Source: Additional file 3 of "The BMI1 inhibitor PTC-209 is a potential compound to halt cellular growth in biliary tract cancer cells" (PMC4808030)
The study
The authors treat human biliary tract cancer cell lines with PTC-209, a small-molecule inhibitor of BMI1, a core component of the gene-silencing complex PRC1, and test what it does to the cells.

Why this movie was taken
It is a representative live recording from a set of five experiments following confluence (% of image area covered by cells), used as a surrogate for growth. GBC gallbladder cancer cells in culture dishes, in serum-free medium, were filmed in parallel on two microscope units in an incubator (37°C, 5% CO2). Left panel (Channel 1): 1.25 µM PTC-209 ("PTC"). Right panel (Channel 2): "UTC", evidently the untreated control. Brightfield, no fluorescent marker; the red and blue tabs are only channel labels. Images were taken every 5 min for 72 h; the movie may not show every one. The printed clock runs from 0 h to 72 h. No scale is given.

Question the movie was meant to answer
How does the area covered by cells change over 72 h with and without PTC-209, and do the two panels differ, and if so from when?

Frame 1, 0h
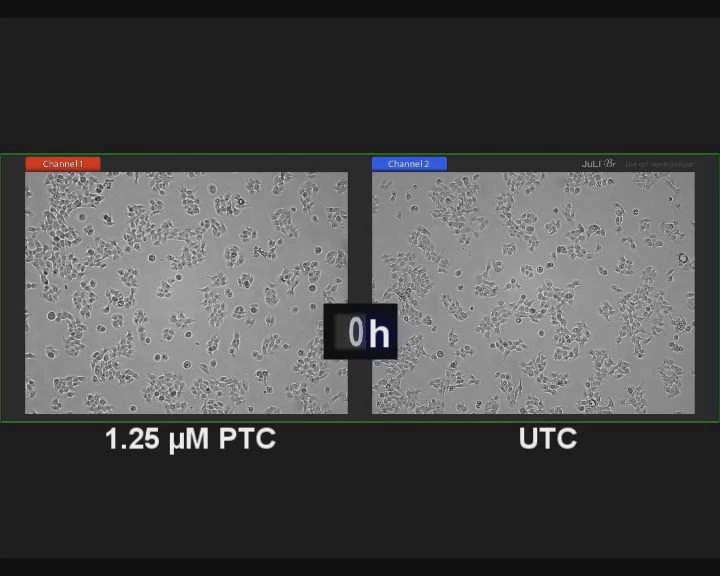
These gallbladder cancer cells are epithelial cells that grip the dish and one another, so they grow as cohesive islands that widen as cells spread, migrate and divide. Confluence therefore mixes cell number with how flat each cell lies. From other work, BMI1 in PRC1 supports RING1B as it ubiquitinates histone H2A, helping silence genes such as CDKN2A (p16/ARF) that restrain the cell cycle. PTC-209 lowers BMI1 levels; because BMI1 must decline and gene expression must shift before division slows, any effect on growth would probably emerge over many hours rather than at once. Serum-free medium leaves the cells dependent largely on their own growth signalling, in both dishes.

At 0 h the two populations are much alike: attached, subconfluent islands of a few to several dozen cells, separated by wide bare areas, covering by eye somewhat under half of each field. Many cells are polygonal, and some at island edges are tapered or extend short processes, so adhesion and spreading are under way. Scattered round cells could be in mitosis, loosely attached or dying; one unlabelled frame cannot tell. Neither population is short of space, so contact with neighbours should not yet limit expansion, and no drug effect is evident.

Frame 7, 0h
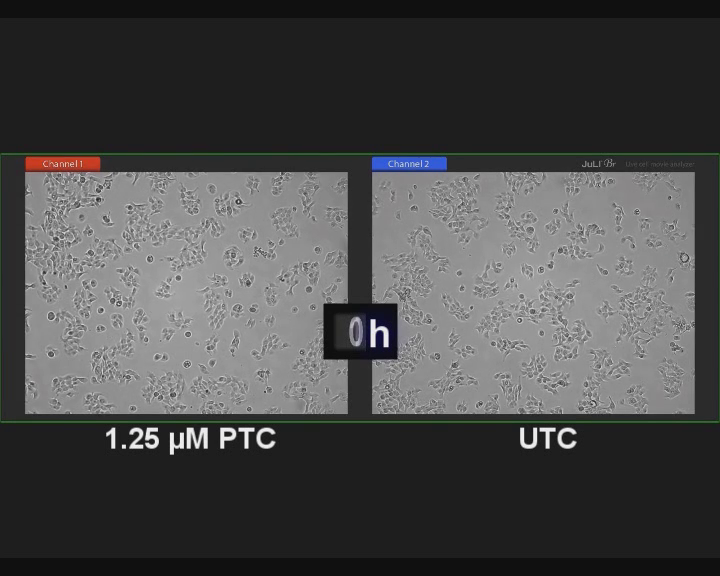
Both populations are attached and motile, reshaping at the cell level without yet gaining ground. Cells at island borders adjust their outlines while the islands keep their positions and neighbours. In the treated dish, a small border group draws out into slimmer, more tapered cells, and untreated cells also lengthen at island edges. This is probably actin-driven protrusion coupled to turnover of adhesions to the dish, which can change a cell's shape within minutes. Cells look slightly flatter in both dishes, which would fit continued spreading, although a small focus change could look the same.

One round treated cell shifts sideways while others nearby stay round and in place. The moving one is probably loosely attached, and none of these clearly divides.

Covered area has not visibly changed in either dish, and the clock still reads 0 h. That is too early for loss of BMI1 to alter cell number, so this interval serves as a shared baseline.

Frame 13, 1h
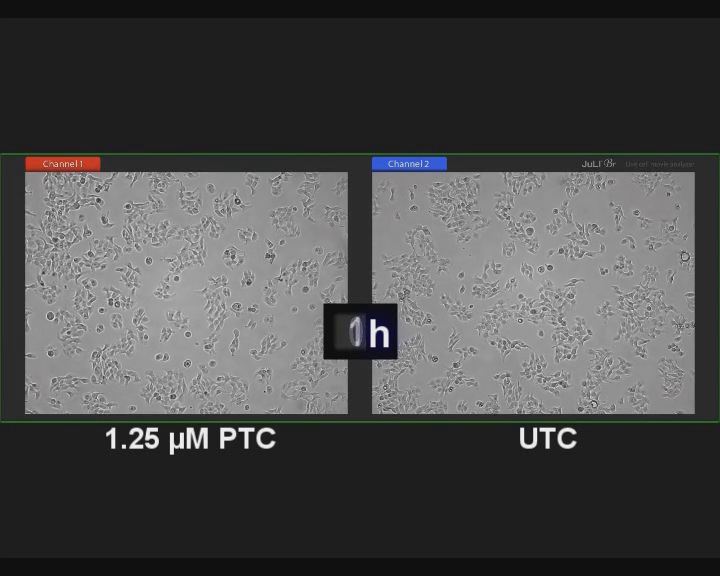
The cells are still remodelling their grip on the dish rather than adding measurable area, and they do so with and without the drug. In the treated dish, cells at island borders keep lengthening and pushing tapered processes onto bare ground, and a small isolated group stretches into a narrower form. Untreated border cells make similar extensions, so actin-driven protrusion and adhesion turnover evidently continue in the presence of PTC-209.

Among treated cells, a loose cluster of small dark bodies draws together into one compact clump within the hour and then stays that way. These may be fragments of dead cells gathered by drift or by a neighbouring cell's pull; a contracting group of living cells is less likely given their small size. The round cell noted earlier shifts again, supporting weak attachment, while its round neighbours stay put.

Islands keep their positions, and confluence remains similar in both dishes. At about 1 h, this fits the delay expected if PTC-209 acts through BMI1 loss.

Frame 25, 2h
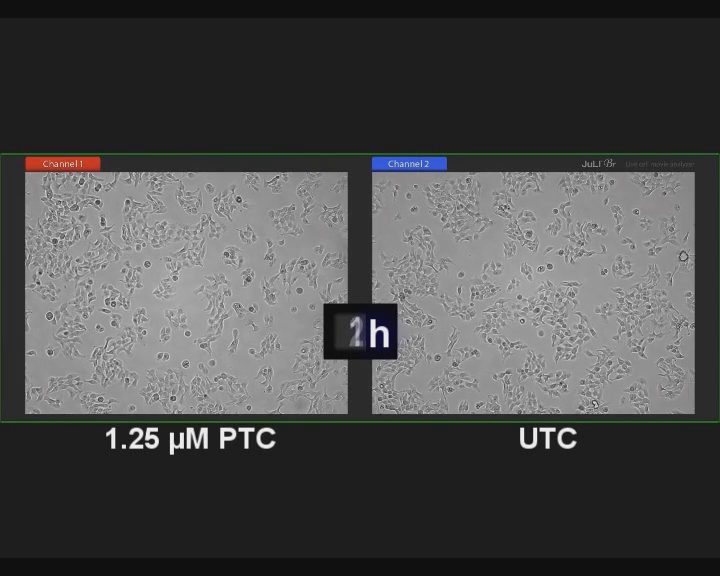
Cells in both dishes are spreading further onto bare ground, and many border cells change from compact polygons into flatter, more tapered forms. In the treated dish, a small isolated cell puts out several short processes and becomes star-shaped, a nearby compact group becomes wedge-shaped, and cells along the lower islands lengthen outward. Untreated border cells also flatten and elongate. This is probably the same actin-driven protrusion, with new adhesions holding the ground gained, so attachment and spreading continue under the drug. The pace of movement is starting to differ, however: over half-hour steps the dishes reshaped equally before 1 h, but the treated cells now change less while the untreated keep their pace.

One smooth, round treated cell makes a short jump rather than a steady crawl, which suggests it is drifting and poorly attached. A close pair of round cells stays round and unspread; they could be recent daughters, but no division was seen and weakly attached or dying cells remain possible.

Any gain in covered area is slight and similar in both dishes, and it reflects flatter cells rather than evident proliferation. At 2 h the drug has no visible effect on confluence.

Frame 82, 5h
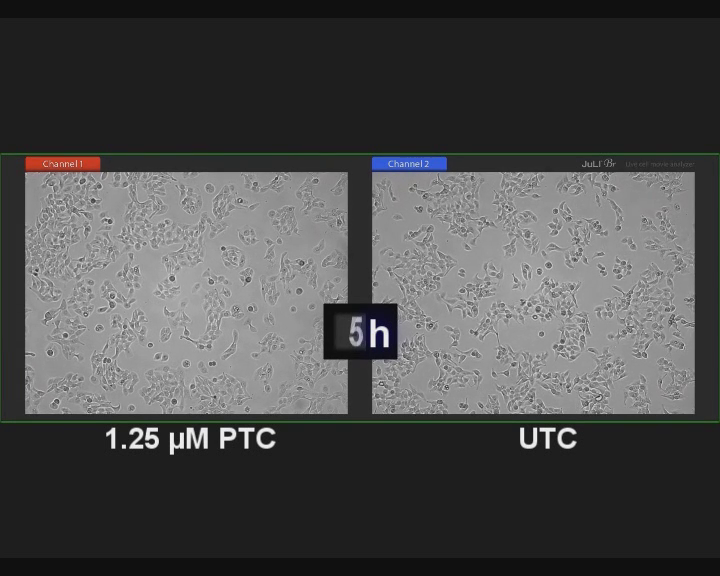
The untreated cells are now rearranging their islands, not just their borders. In the middle of that dish, flat cells gather into tighter, darker clusters around a clearer bare gap, and a thin strand of cell stretches between neighbouring groups by about 4 h. Crawling cells are probably pulling on neighbours through cadherin junctions, so actomyosin contraction compacts an island while its trailing cells stretch. This gathers existing cells and needs no division; cover has levelled off after the early spreading.

Treated cells are slowing down. By 4-5 h they move about half as far per hour as untreated cells, although the two began at the same pace, so the difference is not simply where cells started. It has come quickly for an effect that needs BMI1 to be lost, so another drug action is possible. They still change shape: slender border cells become broader polygons, and one cell now has a round body joined to its island by a thin process. Division continues too, as one treated island cell rounds up at about 4 h and becomes two bodies within an hour. Other round cells stay unspread.

Covered area is still similar, so at 5 h there is no evident growth effect.

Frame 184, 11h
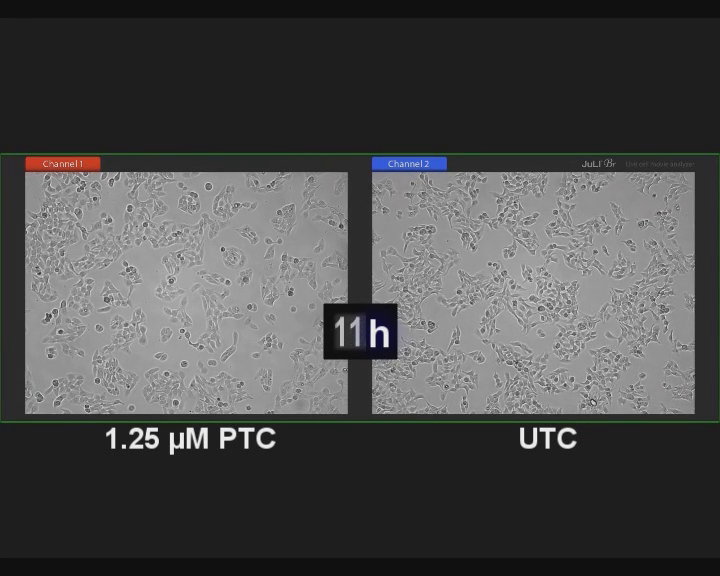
The untreated cells are turning separate islands into a loosely connected, constantly rearranging network, and some of them are dividing. Groups in the middle of that dish stretch toward one another, join and pull apart, and by 11 h cells have gathered into a dense patch where bare ground lay at 5 h, probably by collective crawling with cadherin junctions made and broken as cells meet. One isolated round cell in a lower gap becomes two at about 5.5-6 h, and dark, rounded bodies become most numerous near 8 h before thinning out, which fits a wave of mitotic rounding.

Treated islands largely hold their layout and their cells still move at about half the untreated pace. The cell on a thin process re-spreads into a teardrop still joined to its island, which argues against detachment. Another treated cell rounds up and becomes two between about 7 and 8 h, so entry into mitosis is not blocked. Two nearby round cells stay round and in place, too long for ordinary mitosis, so they are probably unspread or poorly attached.

Untreated cover begins to pull ahead at about 9 h, rising by a few percent of the field by 11 h, while treated cover has stopped rising.

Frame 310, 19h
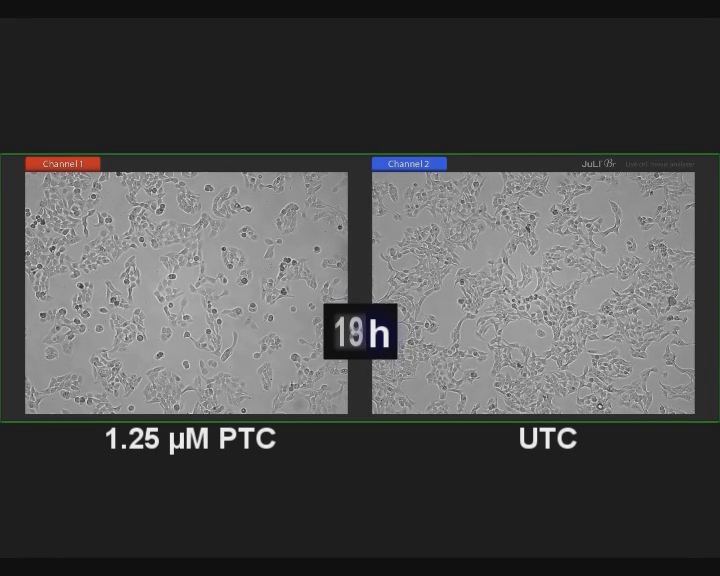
The gap in covered area keeps widening as untreated cells expand and treated cells do not. Untreated cells flatten and stretch, and by about 15-17 h their groups join into longer, more continuous bands, with slender cells bridging the remaining gaps. Bare ground shrinks steadily from 11 to 19 h, probably through both spreading and the divisions seen earlier.

Many treated cells round up. Broad, flat cells at several island edges become compact, dark, rounded bodies, some in chains joined by thin processes, and such bodies reach about twice their 5 h number by 17-19 h. Some of this is mitosis: one of the two persistent round cells condenses at 17 h and splits into two touching daughters by 18 h, and cells within islands also round and split in about an hour. Others stay round much longer, including a pair that rounds together from about 12 h to 18 h, so mitosis may be delayed or prolonged. In HAP1 cells a related BMI1 inhibitor lengthened mitosis (PMC7188281); here weakened adhesion, stress or early death could also keep cells round.

The late timing fits BMI1 loss but does not exclude other drug actions. The second persistent cell remains a single round body.

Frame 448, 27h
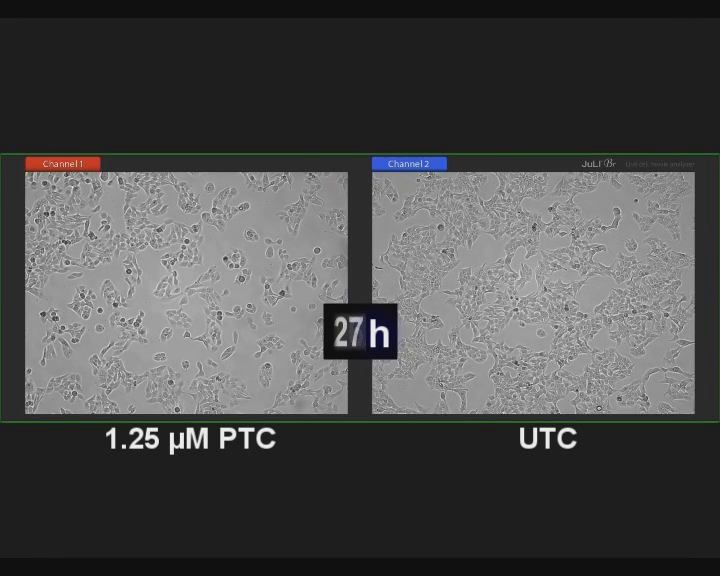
The untreated cells are merging their bands into broad, cohesive sheets. From about 21 h, ragged, tapered cells give way to closely packed polygons, especially in the large island toward the left of that dish, whose free edge becomes a smooth arc by 27 h. Cadherin junctions and actomyosin tension along the border probably hold such an edge taut. Cover rises gradually as gaps narrow; smaller, denser cells alongside wider cover make added cells through division the likeliest cause, though inward migration could contribute. Their movement is also slowing as they pack.

Treated cells gain no ground, and the confluence gap widens slowly. Some rounded chain cells re-spread into a flat group with a long process, while others gather into grape-like clusters, and the number of dark round cells falls again. The earlier rounding was therefore partly reversible. The pair that had stayed round from about 12 h separates into four or so bodies just after 19 h and becomes a small flat cluster, so these treated cells probably completed division after a long rounding. The two daughters of the persistent round cell stay round and attached to each other, so division was not followed by spreading; the undivided cell beside them has not moved.

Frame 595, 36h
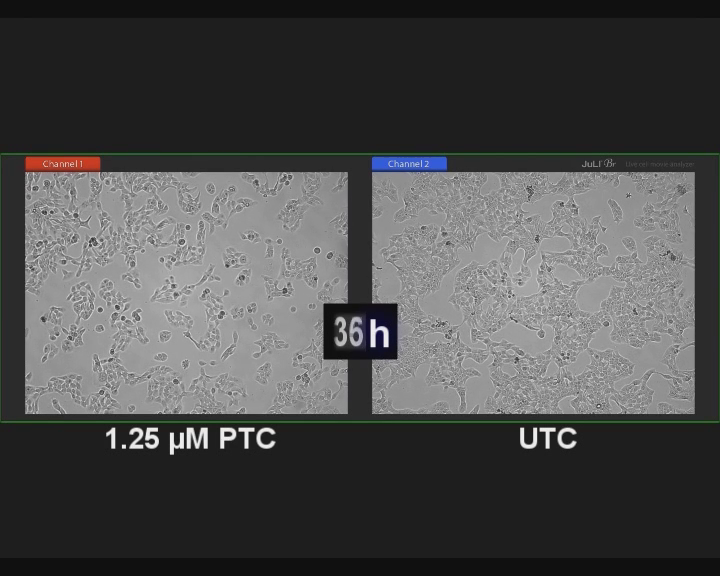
The untreated cells are now consolidating their sheets more than claiming new ground. In the central group, cells bunch into a tight, rounded cluster at about 30-31 h, then settle into a packed sheet with a smooth edge by 36 h. Cadherin junctions and border actomyosin probably drive this compaction. Because it clears ground in some places while cells fill it in others, cover rises only slightly and understates the gain in cell number suggested by the smaller, tighter cells. The small two-cell patch in the lower gap elongates, touches a neighbouring band at about 33-35 h, then pulls back and rounds up by 36 h, as if entering mitosis. A dark, granular clump appears on the upper sheet by 28-30 h and persists, probably dead-cell debris, so some loss occurs without the drug.

Treated cells keep swapping between rounded and spread forms: a grape-like group sends out pointed processes, while a flat group with a long process contracts into a lump. Their islands show no net gain, so the gap in confluence persists. The two round daughters remain side by side and unspread.

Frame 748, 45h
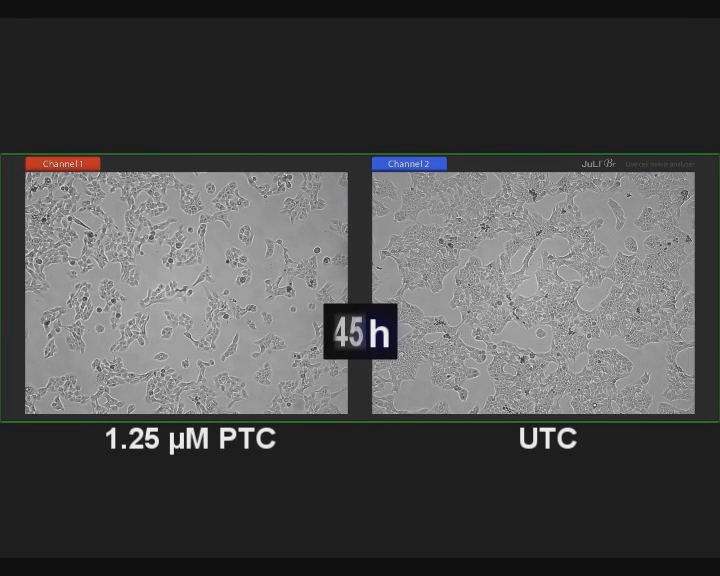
The untreated cells are again taking ground, closing gaps by stretching across them while their sheets stay cohesive. At about 39-40 h, cells at the upper edge of the central gap lengthen into a slender tongue that remains to 45 h, subdividing the space. Leader-like protrusion with junctional pulling on followers probably drives this. Division adds cells too: the small patch in the lower gap splits into three or more bodies at about 37-38 h, then flattens into a tight patch by 45 h, roughly 31 h after its founder first divided. Crowding has slowed the sheets, so untreated cells now move little faster than treated ones, although they started twice as fast. More dark clumps collect on the sheets from about 39 h, probably dead cells or debris, so growth is outpacing some loss.

Treated cells still change shape without gaining ground: a partly rounded group re-spreads into angular cells, while another cluster acquires dark granules, perhaps from dying cells. The two round daughters keep their size and stay touching, with no sign of degeneration, and the undivided cell beside them is unchanged. Treated cover slips slightly as untreated cover rises modestly, so the gap in confluence widens.

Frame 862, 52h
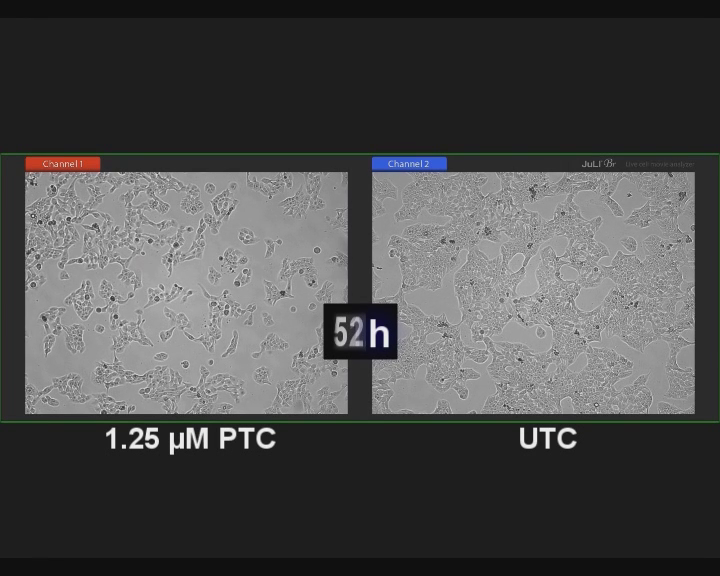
The untreated cells are now mostly refining their sheets. Cells around the central gap draw its ragged margin into smooth curves, and the small oval opening beside the tongue narrows, probably through border actomyosin tension and forward crawling. A clear, rounded opening appears within the left sheet at about 47-48 h and is gone by 51 h, so a tear or a swollen, vacuolated cell was probably resealed or collapsed. The bay between the left sheet and central group stays open, and the small patch of sister cells remains isolated in the lower gap. Cover rises only slightly.

Treated islands stay largely separate. One dark, clustered group re-spreads into slender cells, while another gathers very dark, compact bodies, and dark round cells appear where flatter cells lay, probably dying or detaching, though mitotic rounding is possible for some. The two round daughters remain touching and the same size, and their round neighbour is unchanged, so these cells persist without spreading. Treated cover slips a little further, so the confluence gap widens, with both continued survival and some probable loss under PTC-209.

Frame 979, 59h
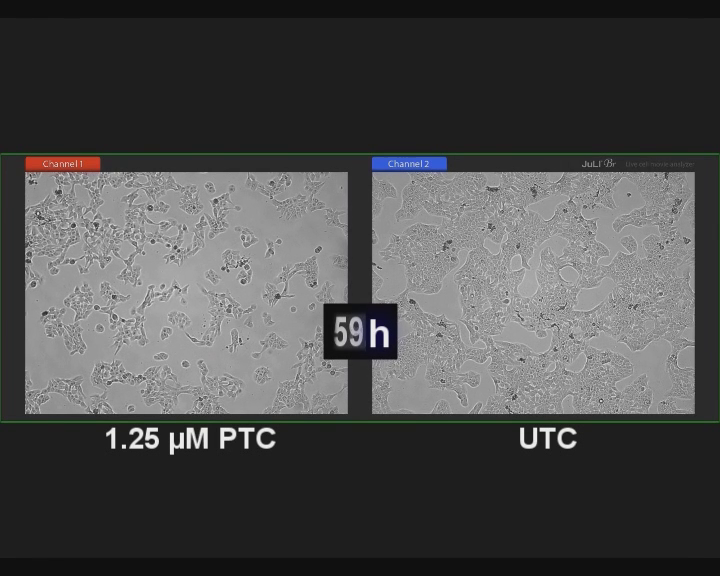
The untreated cells are still closing their remaining gaps, slowly and from the edges inward. The small oval opening beside the tongue shrinks a little and the rounded gap to the right of the central one keeps a smooth, taut rim with little change in size, which fits border tension plus slow forward crawling. The sister-cell patch in the lower gap meets the margin by about 57 h and is only a bulge on the sheet's edge by 59 h; it probably formed junctions with the sheet. The bay beside the left sheet stays open. More dark, elongated clumps collect on the sheets, so some loss probably continues as cover rises modestly.

Treated islands remain largely separate. Cells in one lower group stretch into slender, tapered forms, while several dark round bodies sit beside them, one next to a long thin process. Protrusion therefore persists alongside probable detachment or death. The two round daughters now show a clear notch where they touch, as expected from viewing the same pair at another angle, while the round neighbour stays unchanged. Treated cover slips slightly again, so the confluence gap widens.

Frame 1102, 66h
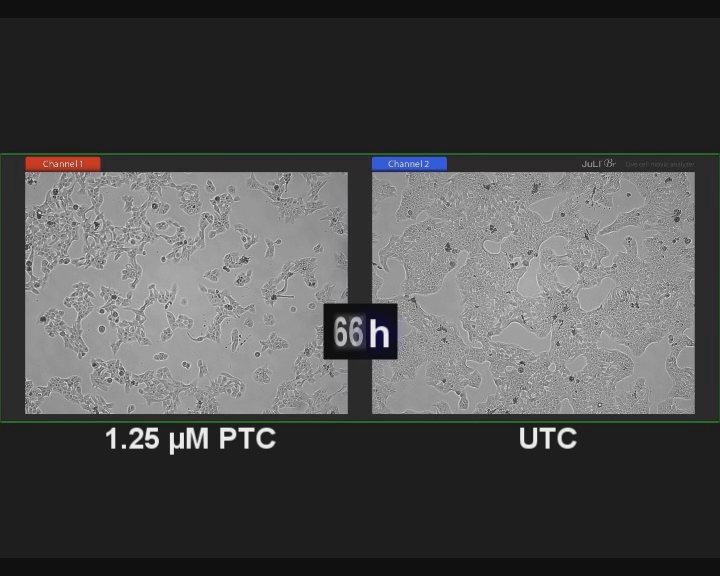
The untreated cells nearly finish closing one of their smallest gaps while larger ones persist. The oval opening beside the tongue narrows to a slit by about 63 h, and dark and bright rounded bodies crowd it from 64 h, leaving only a small, bright pocket at 66 h. Crawling edges probably almost met there; the bodies could be cells squeezed upward, dying or in mitosis. Closure is not one-way, because the rounded gap to the right of the central one widens between about 60 and 65 h as the sheet around it shifts. The bay and central gap stay open with smooth borders, so cover rises only slightly. Dark clumps remain on the sheets, consistent with some continuing loss.

Treated islands show no net gain. The slender lower group draws into a more compact form, and where dark round bodies sat beside it there is now a flatter, angular cluster. Some may have re-spread or joined neighbours, weakening the 59 h reading of detachment or death. The two round daughters remain together and unspread, and their neighbour is unchanged. The confluence gap persists at 66 h, reflecting failed expansion more clearly than wholesale death.

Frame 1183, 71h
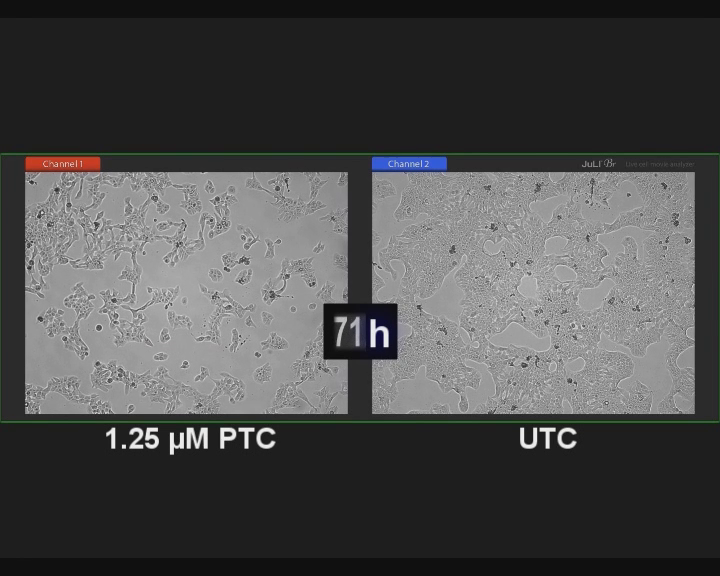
The untreated cells keep closing their enclosed gaps. The last pocket beside the former tongue disappears by about 71 h, the central gap loses well over half its area between 66 and 71 h, and the rounded gap to its right shrinks from about 67 h, with smooth edges. Border actomyosin tension and forward crawling probably do this together, while cells in the densely packed sheet supply the advance. The bay beside the left sheet and the wide lower gap stay open, so cover rises only modestly and confluence is still incomplete.

Treated cells mostly trade shape for position, and some reconnect. A lower group flattens into a broader patch with a thin tapered process, and thin strands come to bridge several groups, so some cells still adhere and pull on one another without covering more ground. A round body appears beside a dark clump; it could be detaching, dying or in mitosis. The two round daughters and their neighbour remain unspread.

Across the movie, cover rises equally in both dishes to about 5 h, begins to separate near 9 h, is clearly different by 13-15 h and differs strongly by 71 h. Treated cover falls slowly after about 30 h. This fits suppressed net growth under PTC-209, but cannot separate slower division from death or weaker spreading, nor prove that BMI1 loss is the cause.

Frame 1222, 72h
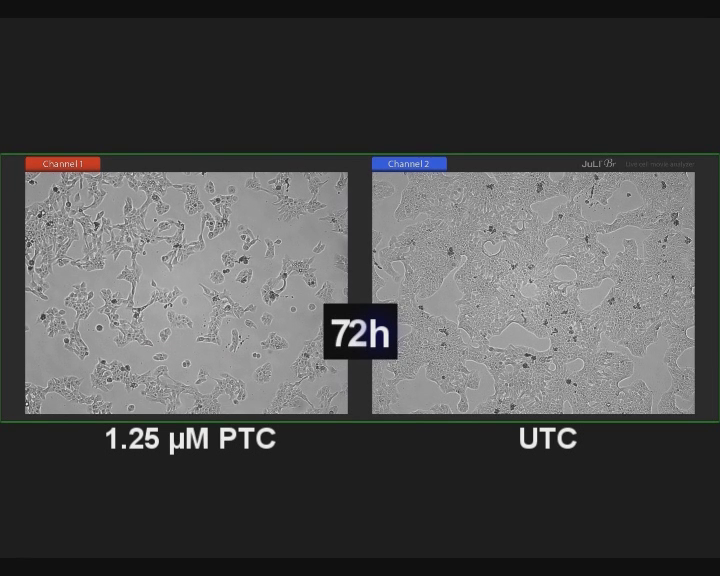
The untreated cells are still closing enclosed gaps as the recording ends. The small central opening contracts while elongated cells converge on it, and the rounded gap above and to its right narrows to an oval. This again fits forward crawling combined with border actomyosin tension. The larger bay and wide lower gaps remain, so the sheets are extensive but not fully confluent. The clock holds at 72 h while cells keep changing, so closure speed cannot be judged here.

Treated cells show no clear net gain; their groups stay sparse, some joined only by thin strands. The round body beside the dark clump becomes smaller and more angular, so the options left open at 71 h now lean toward partial re-spreading, although shrinkage is possible. The thin process persists, and the two round daughters and their neighbour remain unspread.

The endpoint supports lasting suppression of net expansion under PTC-209, with the gap opening from about 9 h. Untreated cells cover roughly 85% of the field, while treated cover is back near its starting level. Continued shape change shows that many treated cells are still active, so too few surviving daughters, some death and unstable spreading may all contribute.

